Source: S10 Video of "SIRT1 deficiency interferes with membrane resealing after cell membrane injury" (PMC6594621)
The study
The authors ask what the protein deacetylase SIRT1 does in muscle, using skeletal muscle-specific knockout mice and cultured mouse C2C12 muscle cells whose plasma membrane is wounded with a laser.

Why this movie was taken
It is a high-power view of C2C12 myoblasts transfected with Sirt1-siRNA (30 nM, about 48 h) to lower SIRT1; a companion movie shows control siRNA. The medium contains FM1-43 (green), a membrane-impermeable dye that fluoresces when it inserts into membranes and can enter a cell through a break in its surface. The red cross in a small box marks the laser injury point; the mark is an overlay fixed in the image. A 1 x 1 µm area was irradiated with a 405 nm laser, five times over about 20 s. Single confocal panel, 100x objective. The methods give one image about every 5 s: about 20 s before injury, then during injury, then 4 min after. No clock or scale bar is visible in the frames provided.

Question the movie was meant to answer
In cells with lowered SIRT1, what happens to the dye signal, the vesicles and the cell edge at and around the injury site over time?

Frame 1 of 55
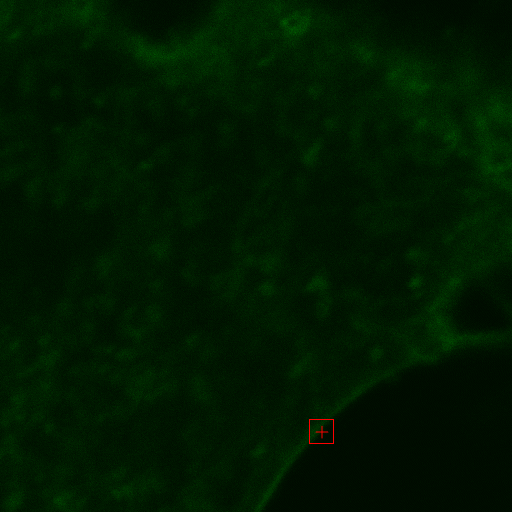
This C2C12 myoblast is still intact, and its plasma membrane is the barrier about to be tested. FM1-43 in the medium inserts into the outer leaflet but cannot cross the bilayer. It therefore traces the free edge beside the target as a thin, unbroken line, while the cytoplasm behind stays dim. That edge bows smoothly inward toward a brighter corner from which a thin process extends, a shape probably set by cortical tension between attachment points. Faint puncta and a ring-shaped vesicle far from the target are probably endosomes that took up dyed membrane before injury, although some blurred patches could be surface membrane out of focus.

In muscle and other cells, a tear lets calcium rush in. Calcium then drives vesicles to fuse with each other and with the surface, recruits repair proteins such as dysferlin, annexins and MG53, and promotes shedding of damaged membrane, often resealing the hole within about a minute. Until it closes, FM1-43 enters and lights up internal membranes, so continuing dye gain reports a persistent leak. The laser will open the marked edge to ask whether a cell treated to lower SIRT1 can still mobilise vesicles and reseal. The knockdown itself cannot be seen here, and this frame shows no breach yet.

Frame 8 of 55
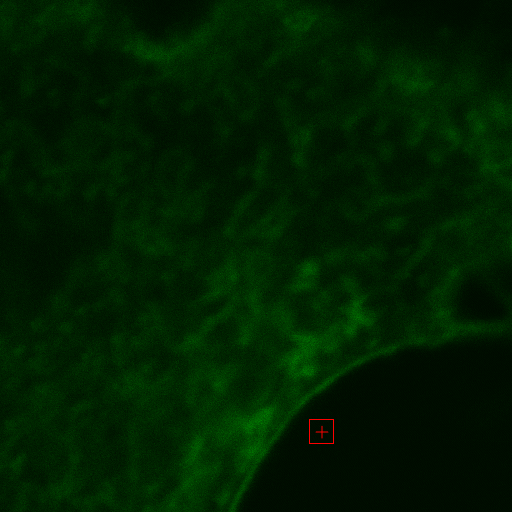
The plasma membrane has been breached, and FM1-43 is reaching membranes inside the myoblast. The cell held steady through frame 5. By frame 6 its edge had pulled about 0.8 µm inward off the target, if the box marks 1 µm, while the opposite side of the cell stayed in place, so this is local retraction rather than drift. The edge then keeps creeping inward, to about 1 µm by frame 8. A quick mechanical recoil followed by slower pulling would fit. Calcium-triggered actomyosin contraction or laser-cut adhesions could each contribute.

Dye entry shows in the same frame as the retraction. Irregular patches just behind the edge brighten at once, then thread-like membranes deeper in the cell follow over the next 10 s, probably ER and perhaps mitochondria. This spread from the wound side fits entry through a break better than endocytosis. Some patches may be vesicles gathering for repair, but dye filling existing membranes would look similar. The retracted edge looks continuous and brighter, yet the hole may lie outside this optical plane, so resealing is not shown.

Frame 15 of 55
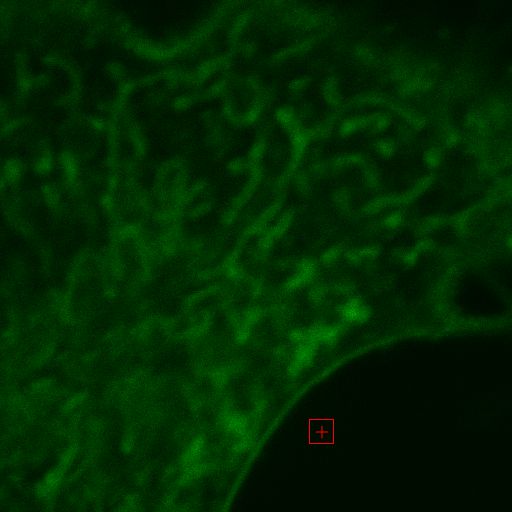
FM1-43 is now labelling membranes deep inside the myoblast. Over roughly 35 s, tubules a short way behind the wound side sharpen first, and by frame 13 a network of curved, branched tubules and short rods stands out farther into the cell. At about half a micrometre wide, if the box marks the 1 µm target, these are more probably mitochondria than the ER I favoured earlier. FM1-43 is cationic, so mitochondrial potential may help draw it in. A slight focus shift could add sharpness, but not easily the inward order of labelling.

Brightening continues after laser exposure should have ended, which fits a persistent leak, although dye already inside could still be redistributing. The patches behind the edge brighten and become somewhat more compact, yet stay largely separated from it by a dimmer strip. The edge creeps inward by roughly another 0.3 µm instead of recovering, so slow contraction or loss of adhesion probably outlasts the first recoil. No vesicle is seen fusing there and no repair patch is building in this plane, so resealing remains undemonstrated.

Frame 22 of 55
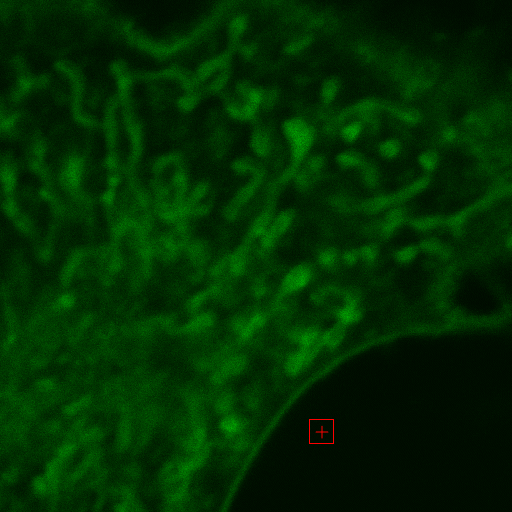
The dyed organelles inside the myoblast are changing shape as well as gaining FM1-43. Thin tubules, probably mitochondria, thicken and become beaded. One branch point gradually fills out into a pear-shaped bulb still attached to its narrow stalk. A wavy rod nearer the wound resolves into a row of round beads by about frame 20, and others shorten into ovals. In other injured cells, calcium overload drives mitochondrial swelling and fission, so an unrelieved calcium load is my best guess. Dye or light toxicity could contribute, and a focus shift could make some tubules look broken.

Some patches behind the edge now resolve into stout rods and ovals resembling the deeper organelles, which weakens the idea that they are repair vesicles gathering. They still do not join the edge, whose inward creep has nearly stopped. The cell's dye gain grows by more than a third over these 35 s, well after the laser should have stopped, and most of the new signal is deep in the cell. A leak therefore remains likely, though inward redistribution is not excluded.

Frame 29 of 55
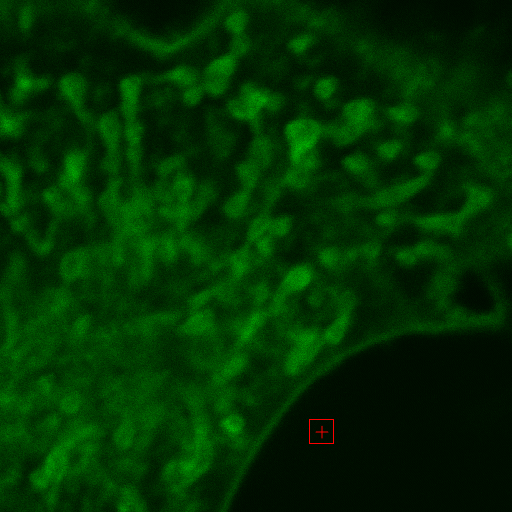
Swelling now reaches dyed organelles deep in the myoblast, well beyond the wound side, so the injury response has become cell-wide. Between about frames 24 and 28, a wavy tubule far from the target shortens into a club, and one of two parallel tubules bulges at its end. Toward the thin process, a long branched thread draws up into a stout fork. The older pear-shaped bulb widens, and a few swollen profiles now show a dimmer centre, as expected when dyed membrane surrounds an expanded interior. Because the cell edges stay sharp, refocusing alone is an unlikely cause.

If these are mitochondria, sustained calcium entry, perhaps with permeability transition, would explain the swelling. Laser or dye toxicity could add to it, and damage already set in motion could continue after resealing.

Internal FM1-43 is still climbing, more slowly: the gain since injury grows by about a fifth in this interval. In another myoblast laser assay followed for 120 s, a plateau counts as repair and an unabated rise as failure (PMC7432481). Near 2 min, this cell has not reached such a plateau. The wound-facing edge stays put, with no visible vesicle fusion or repair patch.

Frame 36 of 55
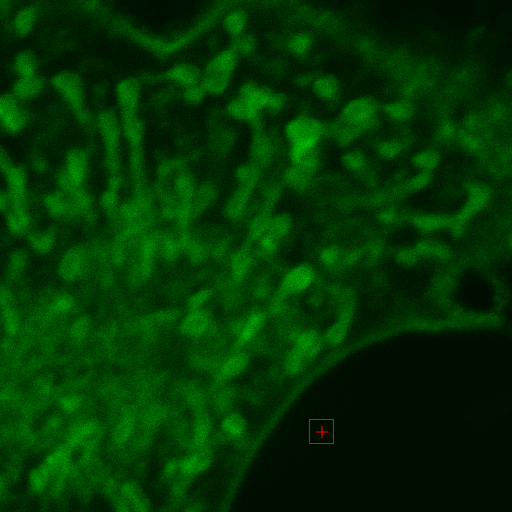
Dyed organelles far from the wound are still breaking up and rounding, often in quick local steps rather than as a steady wave. Deep in the myoblast, a V-shaped tubule keeps both arms through frame 31. By frame 33, about 10 s later, it is a short crescent that then holds its form. A star-shaped neighbour changes more slowly, its arms thickening into broad lobes. Most of the clubs and forks formed earlier keep their shapes. If these are mitochondria, the V's change fits fission or collapse followed by swelling, probably under lingering calcium or oxidative stress. An arm tilting out of focus could mimic part of it.

Nearer the wound, a stout patch behind the edge now looks like rounded lobes, again more like swollen organelles than gathering repair vesicles. Internal FM1-43 keeps rising at only a slightly lower rate than before, adding about an eighth to the gain since injury, near the wound as well as deep in the cell. Dye is therefore still entering or still being taken up from the cytosol, about two and a half minutes after the breach. The edge has neither recovered its lost ground nor gained a visible dye-rich patch.

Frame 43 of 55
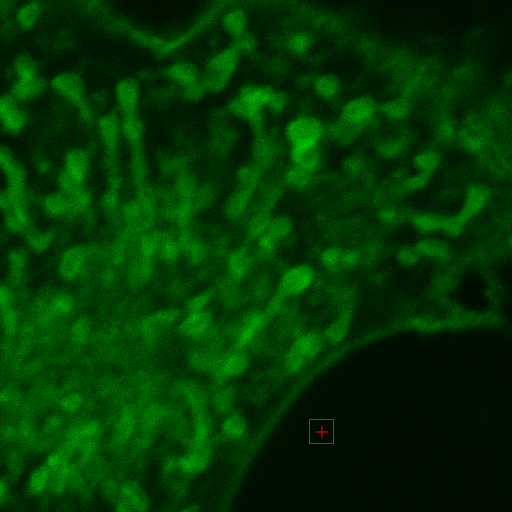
The myoblast's organelles are changing more slowly, and the cell surface begins to change away from the wound. Over about 35 s most dyed clubs, forks and ovals keep their places and general shapes, with no clear return to thin tubules.

One of the two parallel tubules far from the wound gradually develops a clearer bead below its swollen end, and the old pear-shaped bulb deeper in the cell now reads as a stack of lobes divided by bright bands. If these are mitochondria, late constriction or swollen neighbours pressing together are plausible, although a slight focus shift could also sharpen a waist. Near the corner with the thin process, a small ring of membrane rounds up on the border of the dye-poor space and pushes into it, and the free edge beside the corner begins to thicken and brighten around frame 41. Blebbing or folding of the surface could do this several micrometres from the target; membrane moving into focus is the alternative.

The wound-facing edge stays retracted and looks softer than before, with no visible vesicle fusion or dye-rich patch at the injury. Internal FM1-43 still creeps up, adding about 8% to the gain since injury. Slowing fits a shrinking leak or increasingly filled membranes, so it cannot show that the hole closed.

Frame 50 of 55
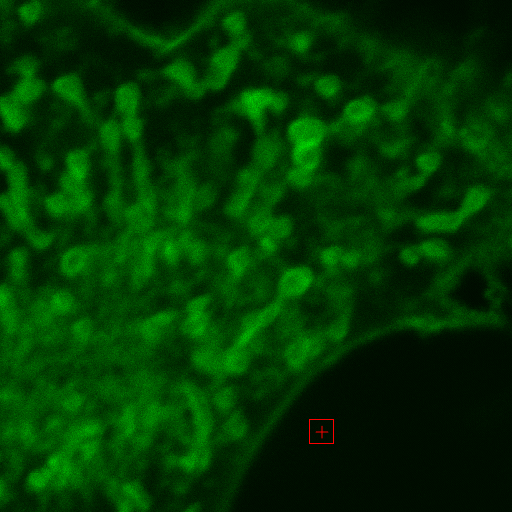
The myoblast's organelles are still swelling slowly. Over about 35 s a stalked club just behind the wound-facing edge rounds further and acquires a clearer FM1-43 rim around a dimmer centre. Deeper in the cell, an oval and the lobe below the head of the old pear-shaped bulb also look more hollow, while that bulb's head stays filled. A bent tubule toward the thin process shortens into a stouter elbow, and the bead below the swollen end of one parallel tubule is set off by a sharper waist. If these are mitochondria, water entering the matrix under lasting calcium or oxidative stress could inflate them this way. A small focus change could sharpen the rims, but not easily shorten the elbow.

Internal FM1-43 rises only about 6% more on the gain since injury, so damage progresses while dye gain is slow. The retracted edge holds its position, and a rounded organelle behind it fades without visibly joining it, perhaps by leaving the optical plane. The thickened, dye-rich stretch of edge beside the process now carries a small outward bump, and the membrane ring in the dye-poor space persists. This is surface remodelling or blebbing several micrometres from the target rather than a visible patch on the wound. Resealing remains undetermined.

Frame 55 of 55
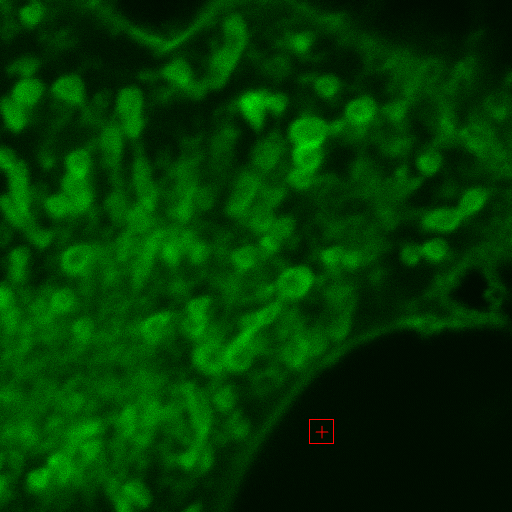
The myoblast ends the recording with its organelles still swelling, about 4 min after injury. Over the last 25 s or so, the stalked club near the wound becomes a rounder FM1-43 rim with a fainter neck, and hollow profiles emerge at the base of its stalk. The elbow toward the thin process becomes two joined lobes, while several clubs lose their tails. Such rounding fits water entering mitochondria, if that is what these are, though slight refocusing could hide thin tails.

Swelling also appears to erase constrictions: the waist below the parallel tubule's swollen end fills into one smooth club. That weakens my earlier reading of it as late constriction, and no division followed there.

Internal FM1-43 has become nearly level only in this last interval, and the wound-facing edge remains retracted and soft, with no visible vesicle fusion or dye-rich patch at the injury. The cell therefore shows lasting injury without visible repair in this plane, but closure of the hole remains unproven. Attributing this to lowered SIRT1 requires comparison with control cells.

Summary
A muscle cell's plasma membrane keeps out calcium and FM1-43. After a tear, other cells use calcium-triggered vesicle fusion and membrane remodelling to reseal. Here, at about 5 s per frame, the myoblast was intact and dim inside through frame 5 (about 20 s). A companion movie with a clock pauses about 11 s before frame 6; if this one does too, later times run about 6 s later than counted. By frame 6 the edge had recoiled about 0.8 µm from the target, if the box marks 1 µm. It then crept to about 1.4 µm by roughly frame 20 and never recovered that ground. FM1-43 labelled internal membranes behind the wound at once, then deeper, revealing a tubular network by about 60–70 s (frames 13–15). These tubules are probably mitochondria, though ER is not excluded. From about 80–140 s they thickened, beaded and became clubs or ovals throughout the cell. Dye gain slowed steadily and was nearly level only over the last 25 s, while swelling continued, leaving hollow, dye-rimmed profiles by frame 55. Lasting calcium or oxidative stress could drive this; laser or dye toxicity could contribute.

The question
Partly answered. FM1-43 entered from the wound side and kept accumulating: about half the final gain was present by frame 17, three quarters by frame 29 and 90% by frame 40. Another myoblast laser assay treats a plateau within 120 s as repair (PMC7432481); this cell was still gaining dye then. The late levelling could mean resealing or filled membranes. No vesicles were seen gathering and fusing at the edge; early bright patches mostly resolved into swelling organelles (frames 15–29), and no dye-rich patch formed at the wound. The edge stayed back, sharp at frame 15 but softer by frames 43–55. In the matching control-siRNA movie, the cell gains very little dye and its edge bulges slowly outward, by about 1.3 µm, instead of retracting. A cell given the SIRT1 inhibitor NAM retracts and fills with dye, as here. These fit poorer repair with less SIRT1, but each is one cell, wounds may differ in size, and a PBS-treated cell also takes up some dye. Later work also reports persistent dye entry and reduced actin build-up at the wound after Sirt1 knockdown (PMC9468153). Closure here is unproven in one optical plane.

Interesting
1. Tubules become hollow, dye-rimmed spheres (frames 15, 29, 55). Swelling is fairly certain; mitochondrial identity is only probable. Similar rings appear in the NAM-treated cell. Permeability transition could explain it. Mitochondrial and ER markers, a potential dye, calcium-free medium and cyclosporin A would test this, with unwounded, dye-loaded cells controlling for phototoxicity.

2. Swelling continues as dye gain tails off (frames 36–55). Organelle injury may outlast a shrinking leak, or the membranes may be filling while calcium still enters. Adding a second impermeant dye late, while imaging calcium, would separate these.

3. Near the thin process, several micrometres from the target, a small membrane ring rounds up in the dye-poor space from about frame 37, and the free edge thickens from about frame 41 and grows an outward bump. This could be blebbing, membrane folding or shedding away from the target, or existing membrane entering focus. My confidence in the cause is low. Fast z-stacks with annexin and ESCRT-III reporters could distinguish these.

